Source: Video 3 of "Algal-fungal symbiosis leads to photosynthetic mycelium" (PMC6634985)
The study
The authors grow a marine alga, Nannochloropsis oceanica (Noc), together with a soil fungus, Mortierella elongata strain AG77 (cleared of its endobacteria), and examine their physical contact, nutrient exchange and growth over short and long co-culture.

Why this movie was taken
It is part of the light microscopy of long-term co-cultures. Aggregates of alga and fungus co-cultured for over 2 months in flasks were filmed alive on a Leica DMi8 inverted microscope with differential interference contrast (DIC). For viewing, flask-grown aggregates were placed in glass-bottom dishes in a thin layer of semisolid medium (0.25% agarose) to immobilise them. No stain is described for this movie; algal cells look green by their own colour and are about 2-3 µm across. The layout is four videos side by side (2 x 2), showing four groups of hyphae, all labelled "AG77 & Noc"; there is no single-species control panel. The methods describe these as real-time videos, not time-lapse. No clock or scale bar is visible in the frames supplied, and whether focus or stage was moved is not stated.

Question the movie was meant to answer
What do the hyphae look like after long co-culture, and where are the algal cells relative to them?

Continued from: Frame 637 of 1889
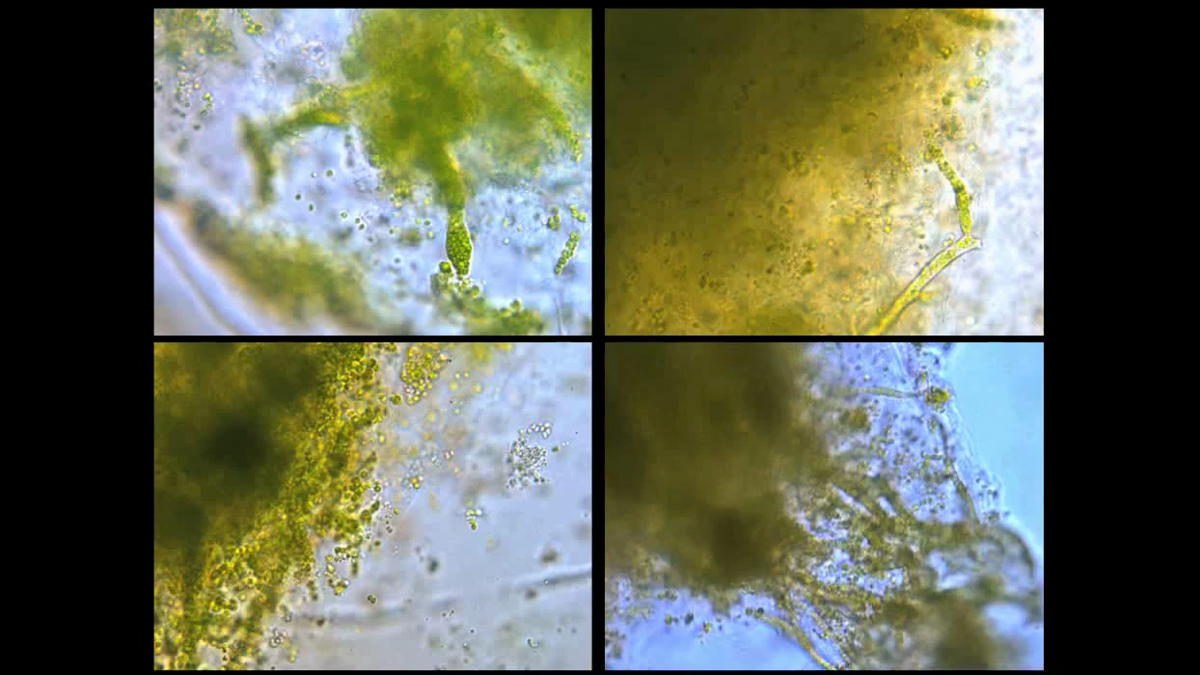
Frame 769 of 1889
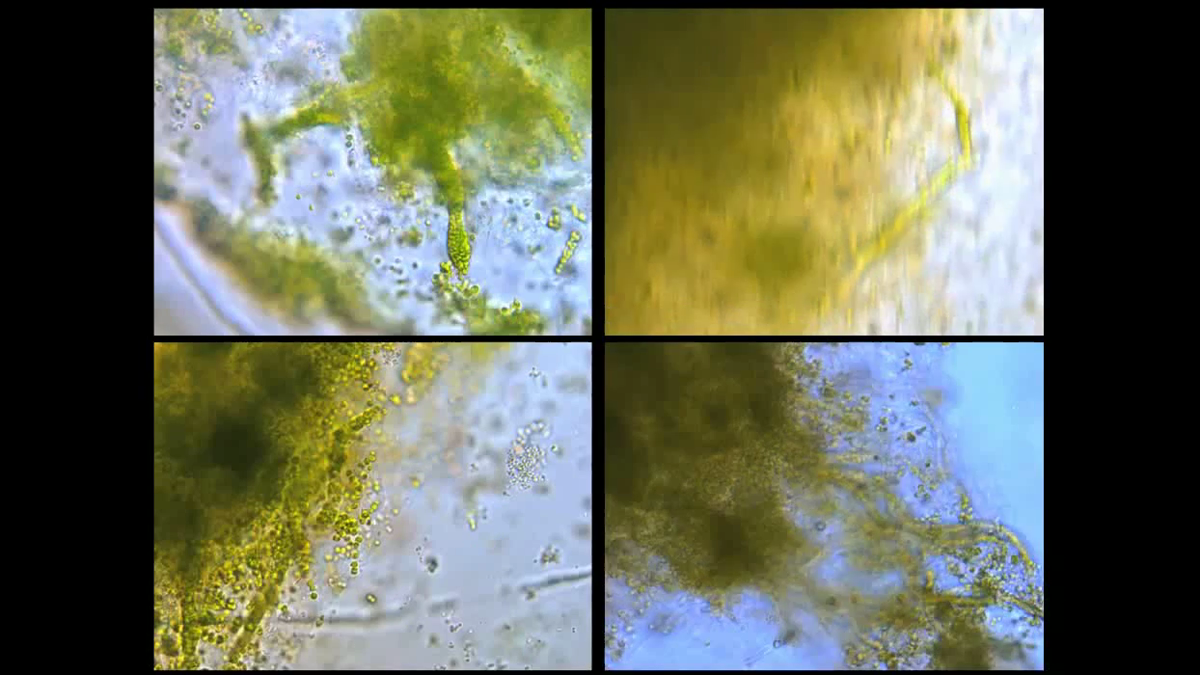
The aggregate keeps its structure; over these few seconds, focus passes through three groups and the stage carries the second group's hypha along, with no visible growth, streaming or uptake.

In the fourth group, the straight filament and the pigmented clump at its end sharpen and then fade together. They therefore lie at a similar depth, which makes true contact more likely than the chance overlap I allowed for earlier. At the new depth the marginal loop resolves into long pigmented strands with separate round algae between them, so algae probably occupy both places.

In the first group, the packed tip blurs into a smooth column and then returns to discrete bodies within the same outline, as a filled tube would.

In the second, the stage travel brings a fork near the lower arm's far end into view, either a side branch or a crossing hypha. In the third, more rim algae separate into individuals beside the same rod-shaped row present from the start, whose unchanged shape again suggests cells held together.

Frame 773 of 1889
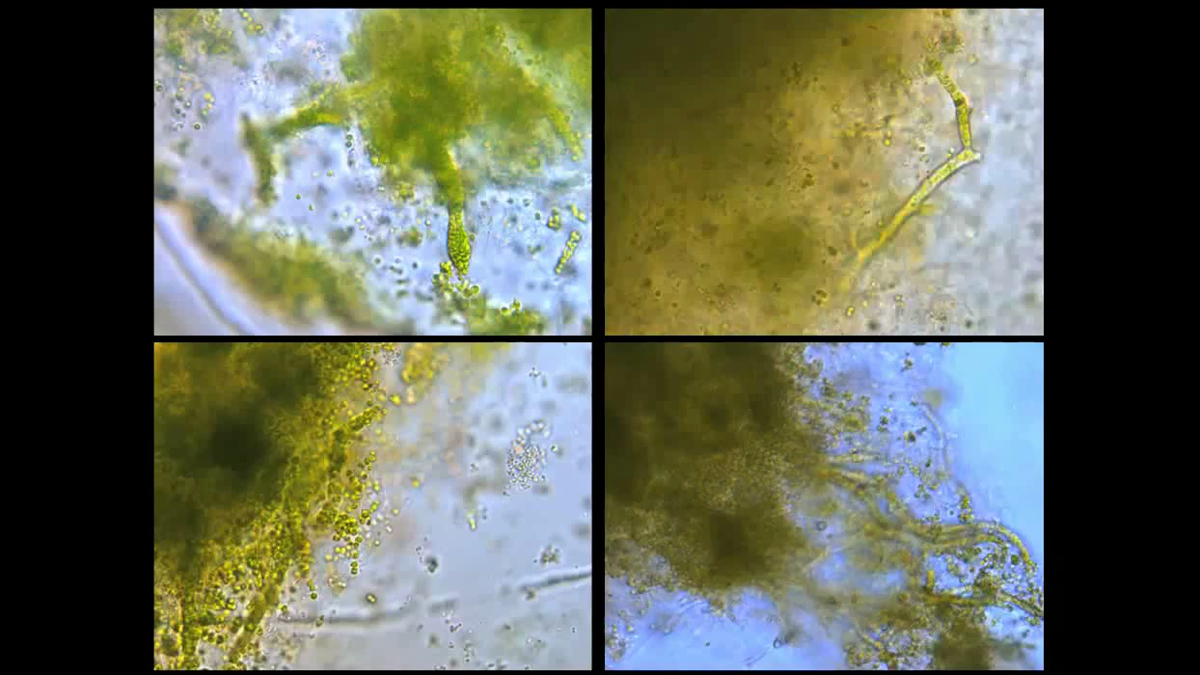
The aggregate did not visibly reorganise; the second group's hypha simply becomes readable as the stage slows, its smearing having been motion blur. The fungus again appears as a tube with unevenly distributed contents. Its upper arm holds discrete pigmented bodies, one notably darker, between continuous edges, while the lower arm near the bend has sparser bodies and ends in an almost colourless stub. This supports partial filling by algae, with the darker body perhaps a denser cell or two overlapping. Farther along, the even colour is weaker evidence, because the pigmented mass behind could tint the hypha.

The fork near the lower arm's far end is still present; a side branch or crossing hypha both remain possible. The bump stays soft while the neighbouring wall is sharp, so it probably lies at another depth. Nothing visibly streams along or leaves the hypha in this fraction of a second.

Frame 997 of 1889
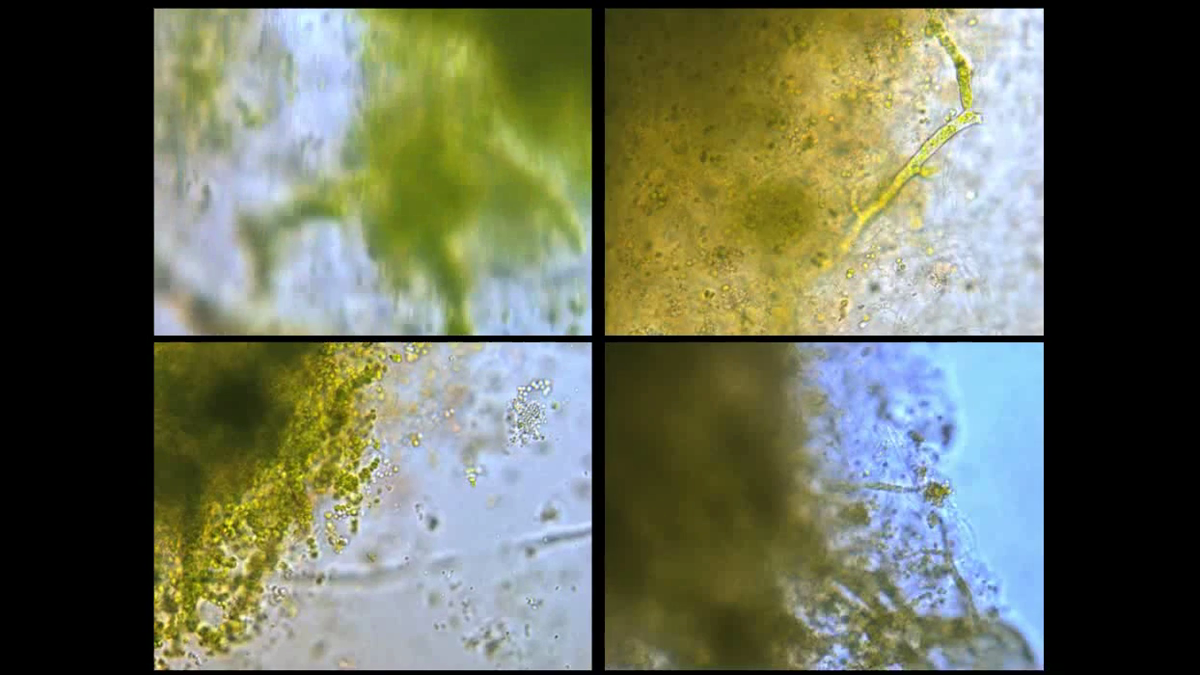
The aggregate keeps its structure while focus and stage move, and the second group gives its clearest view yet of how algae sit in a hypha. Near the bend, the lower arm holds separate, rounded pigmented bodies between two sharp walls about two algal diameters apart, with clear space around some of them and the stub still nearly colourless. Spaced bodies confined by walls fit algae inside a tube better than a surface coat.

The side bump now joins the arm as a short, pigmented projection, so a side branch is more likely than an attached alga. The fork farther along also looks like a branch, which suggests that algae, or their pigment, extend into branches.

In the fourth group, the filament and its algal clump stay together through the stage travel, and another filament leads from near the clump to the mesh, supporting algae gathering where hyphae meet. The first group only blurs and shifts. No growth, uptake or streaming is visible.

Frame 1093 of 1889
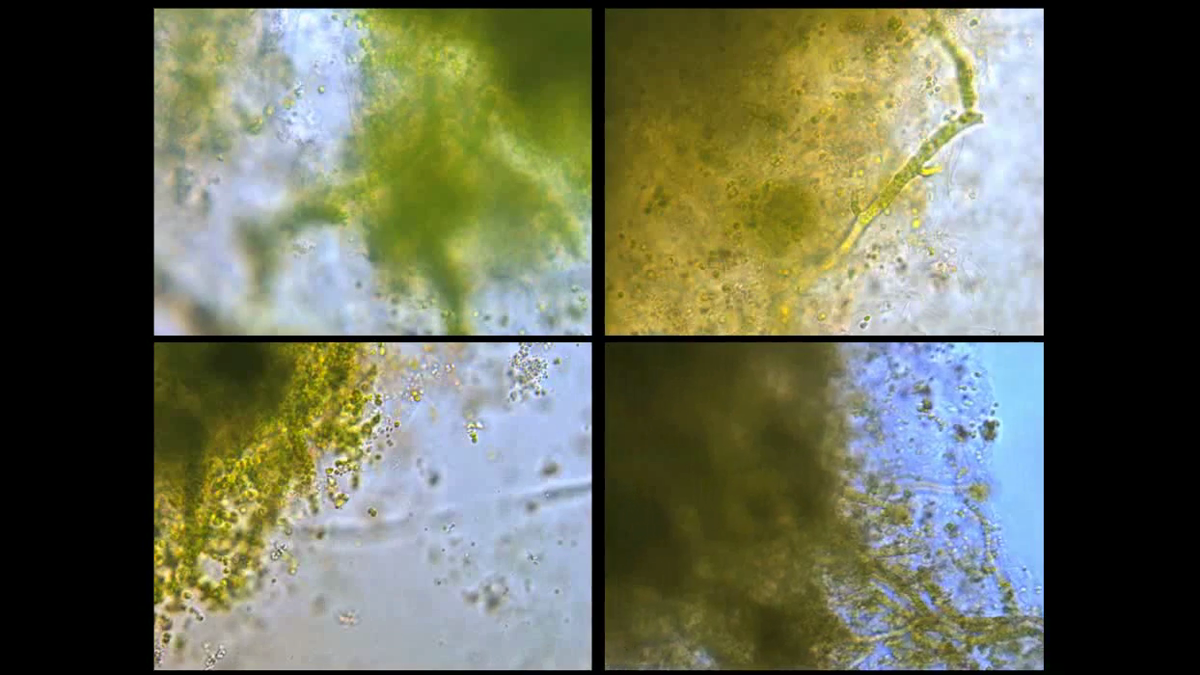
The aggregate keeps its structure while focus shifts through all four groups, and the fourth shows most clearly how its hyphae differ. The straight filament loses its faint tint and becomes a pale tube as its algal clump softens. That colour was therefore partly optical, and the filament is probably an algae-free hypha with algae gathered at its end. The filament running from near the clump to the mesh now looks beaded along its length. The beads could be small algae in or on a hypha, but lipid droplets are also possible, since *Mortierella* is known to be oil-rich. Deeper in the margin, the mesh resolves into branching, pigmented strands with separate algae between them.

In the second group, the side projection sharpens as a pigmented outgrowth continuous with the arm, strengthening the side-branch reading. The arm's spaced bodies now blur into a darker column within the same outline, so their apparent packing depends on focus. No growth, streaming or uptake is visible.

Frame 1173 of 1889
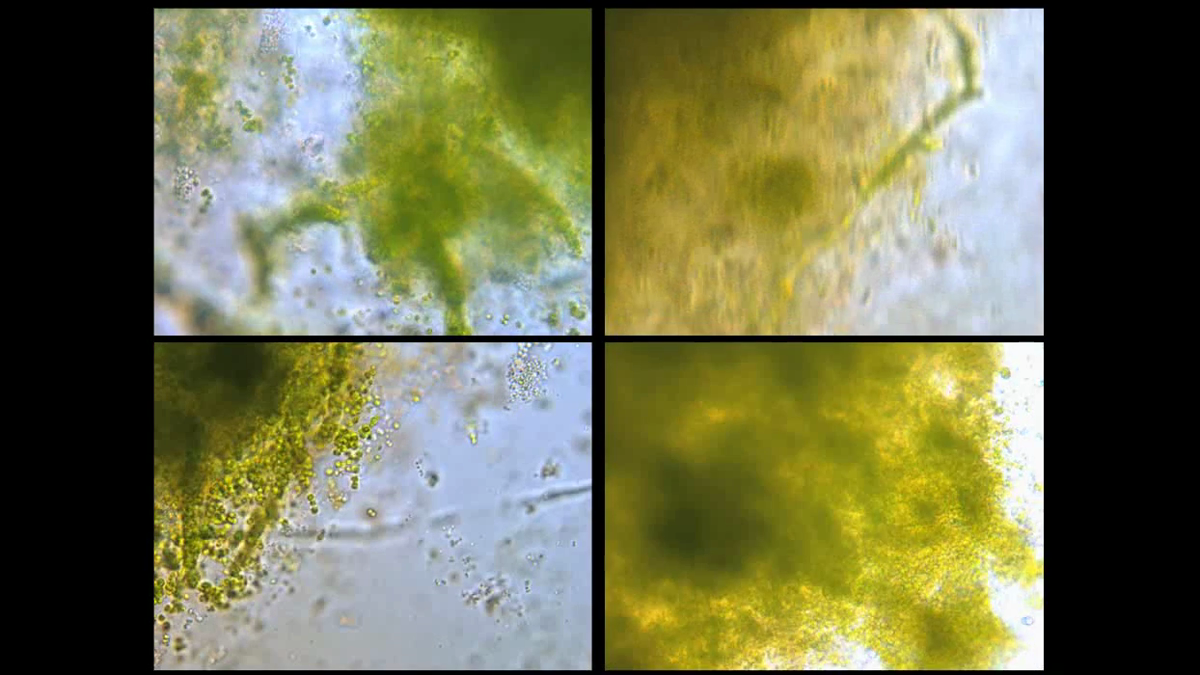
The aggregate's dense masses are largely packed algae, with no visible growth or uptake over these few seconds. In the fourth group, the stage moves inward from the mesh and the image is then brightened. The formerly dark mass transmits yellow-green light, and as focus shifts its surface resolves into fine grains, probably crowded *Nannochloropsis* cells. The remaining dark core is probably just thicker, and the hyphae that presumably bind the mass cannot be picked out. The colour shift is optical, not greening.

In the third group, the rim separates into individual round algae. A pale filament sharpens beside them, roughly in line with another farther out; they are probably one algae-free hypha whose middle lies at another depth. Colourless clusters in the first and third groups resolve into small, rounded bodies, compatible with emptied algal walls or lipid droplets.

The first group's bent strand remains joined to the mass, while the second group's hypha is smeared by stage motion and adds no new evidence.

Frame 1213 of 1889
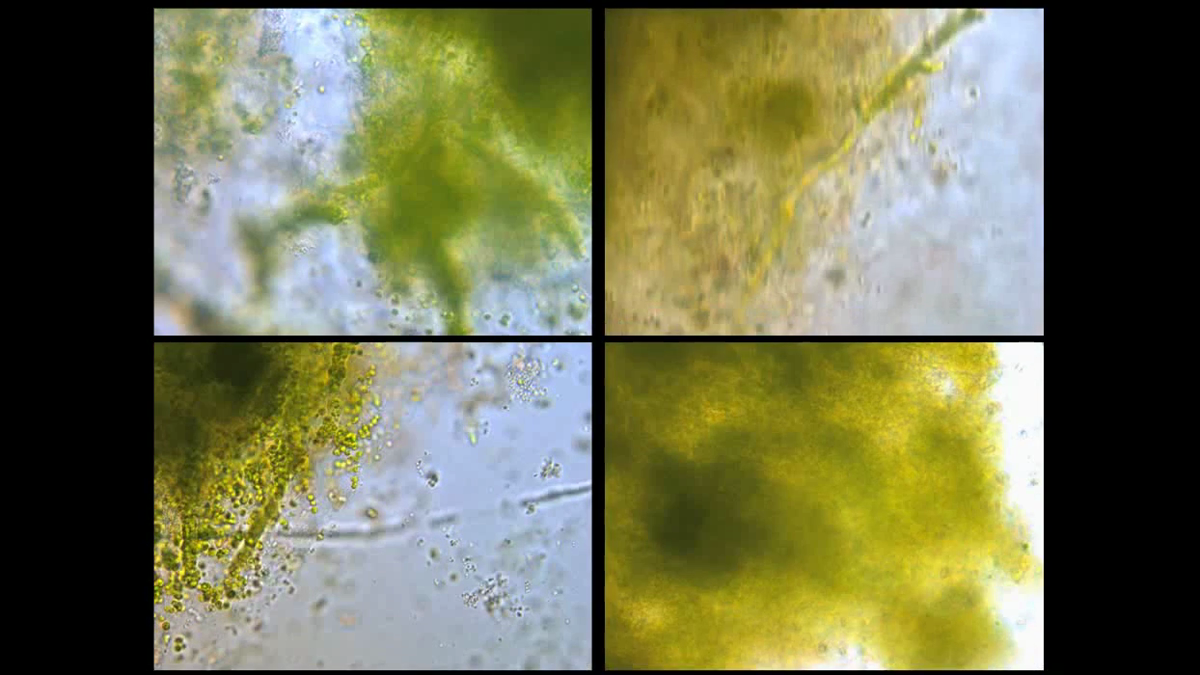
The fungus keeps its structure, but the second group shows that one hypha changes width along its length. As the stage slows, the wide arm, filled with granular pigment, narrows near the fork and continues as a thin, yellowish filament. No packed bodies can be made out in the narrow part, but the image is still smeared by motion, so their absence is not secure. The large bodies, probably algae, may be confined to the wide part, either because the narrow part excludes them or because their presence goes with swelling; both are guesses. The narrow part's even tint may come partly from the mass behind it, so it is not evidence of algae there. The side projection remains a short, blunt, pigmented stub continuous with the arm, which again favours a side branch.

In the third group, a new focal depth sharpens the pale filament from the algal rim outward, in line with its distant segment across a faint gap, supporting one algae-free hypha. The fourth group's grains only blur with focus. No growth, streaming or uptake is visible.

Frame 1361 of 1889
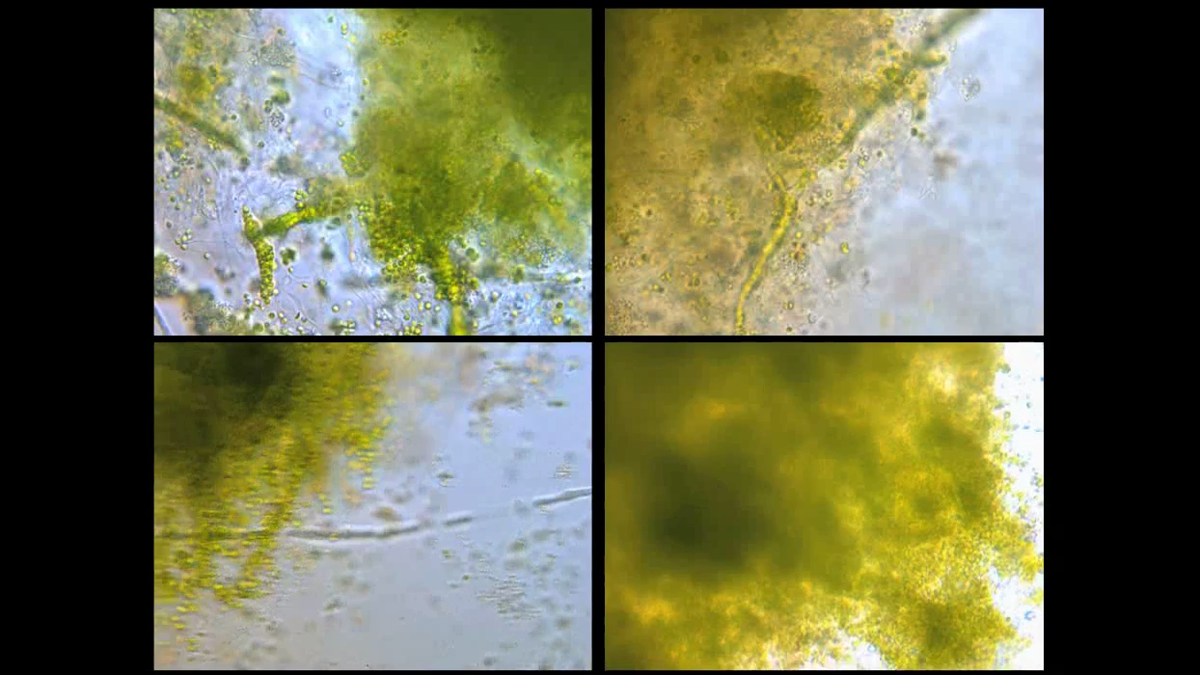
The aggregate keeps its structure as focus moves through it, and the first group now shows that its bent strand is packed with algae to its end. The blurred pigment resolves into round, closely set bodies along both the strand and its crosswise end piece, as it does in the thick strand leaving the mass nearby. One side of the end piece has a fairly smooth edge, as a wall would give, while single algae bulge from the other, so filling and surface attachment may both occur there. Fine colourless filaments around it are probably algae-free hyphae.

In the second group, the filament beyond the wide arm briefly sharpens into a walled tube with grainy, pigmented contents, then a change of focus turns it into an even, bright core. My suggestion that algae are confined to the wide part is therefore weakened. It also forks: a thinner branch leads toward a rounded clump that resolves into algal cells, probably another hyphal gathering point.

In the third group, a parallel-walled tube briefly emerges among the rim algae before stage motion smears it. No growth, streaming or uptake is visible.

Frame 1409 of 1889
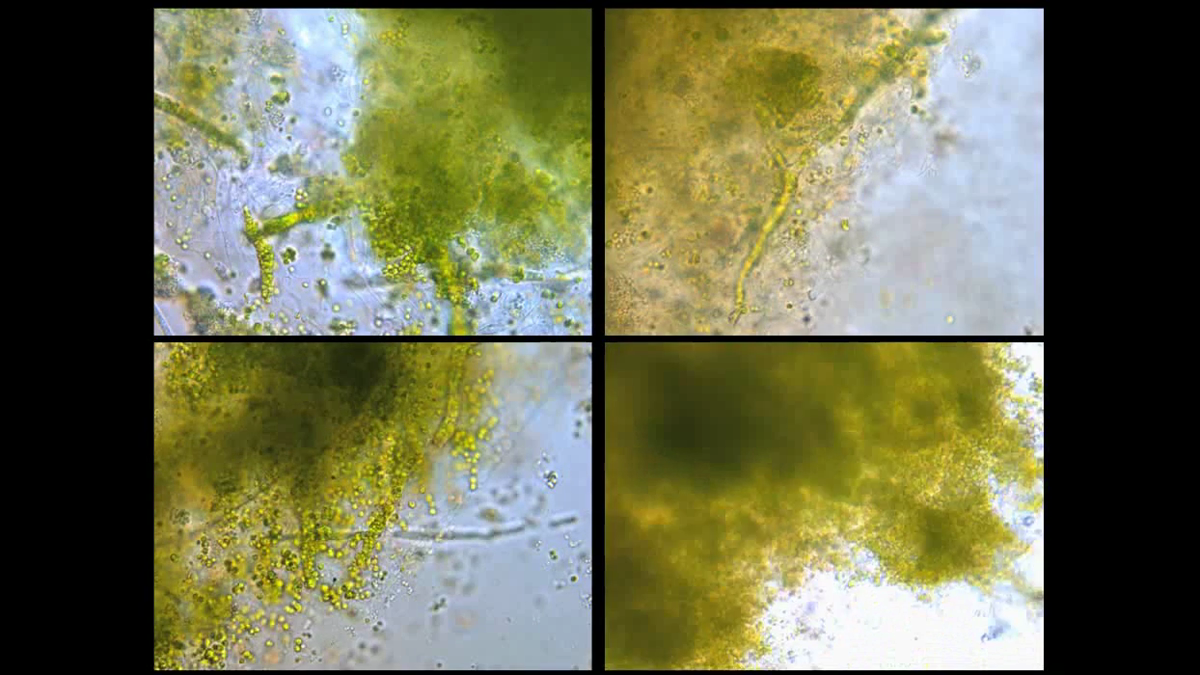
The aggregate keeps its structure while stage and focus move. In the second group, the far end of the filament leading away from the fork comes into view. Its pigment runs evenly down to a small, almost colourless two-pronged tip, where one or two round pigmented cells sit at the side. At this depth the tube shows as a bright core, so separate bodies inside it cannot be made out. The tip could be a pair of fine branches or a broken end, and the hypha may also continue out of focus.

In the third group, once motion stops, the rim resolves into many separate, round *Nannochloropsis* cells. The pale hypha emerges from among them with clear walls and no visible pigment, so lying amid dense algae does not by itself fill a hypha. The parallel-walled tube reappears farther up the rim, yellowish, with algae crowded against it.

In the first group, a separate strand sharpens to show pigmented granules between fairly even edges, another probable algae-filled hypha. The fourth group's newly exposed border is grainy, consistent with packed algae. No growth, streaming or uptake is visible.

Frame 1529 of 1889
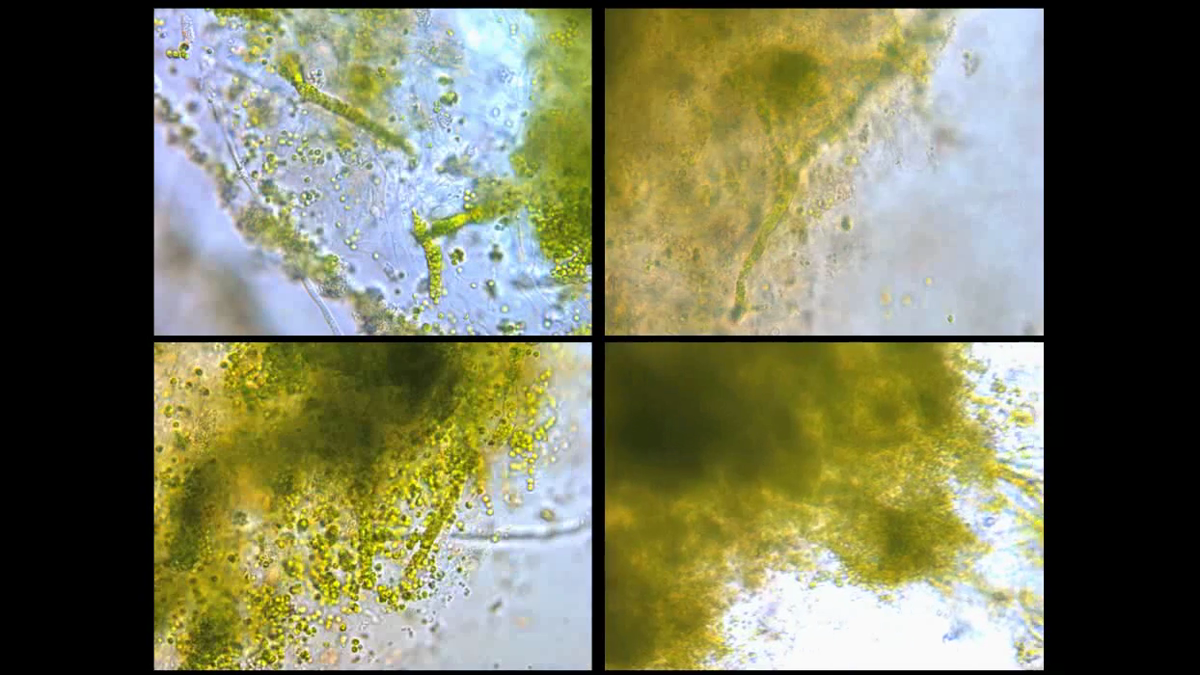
The aggregate keeps its structure; in the second group a change of focus resolves the lower hypha's even core into closely set pigmented bodies that reach almost to its end. Packing by algae therefore probably extends well beyond the wide arm. The split tip becomes a dark, blunt end at this depth, leaving its form unsettled.

Stage travel in the first group exposes algae-filled and apparently empty hyphae within one small area. The separate strand is now visible along its length, with pigmented granules between fairly even edges and, at its far bent end, brighter, closely packed bodies, so filling again seems uneven along one hypha. Nearby, a long, clear-walled, colourless filament, or two in line, crosses a band of clumped algae and granular material at the aggregate's border. It is probably an algae-free hypha, and the band may be held by a shared matrix, though that is a guess.

In the third group, a short strand at the rim sharpens into a rod of crowded pigmented bodies with fairly straight sides, near the still-colourless hypha. It is probably another colonised hypha, but no wall is clear. In the fourth, pigmented strands fan outward from the mass, suggesting hyphae extend from it. No growth, streaming or uptake is visible.

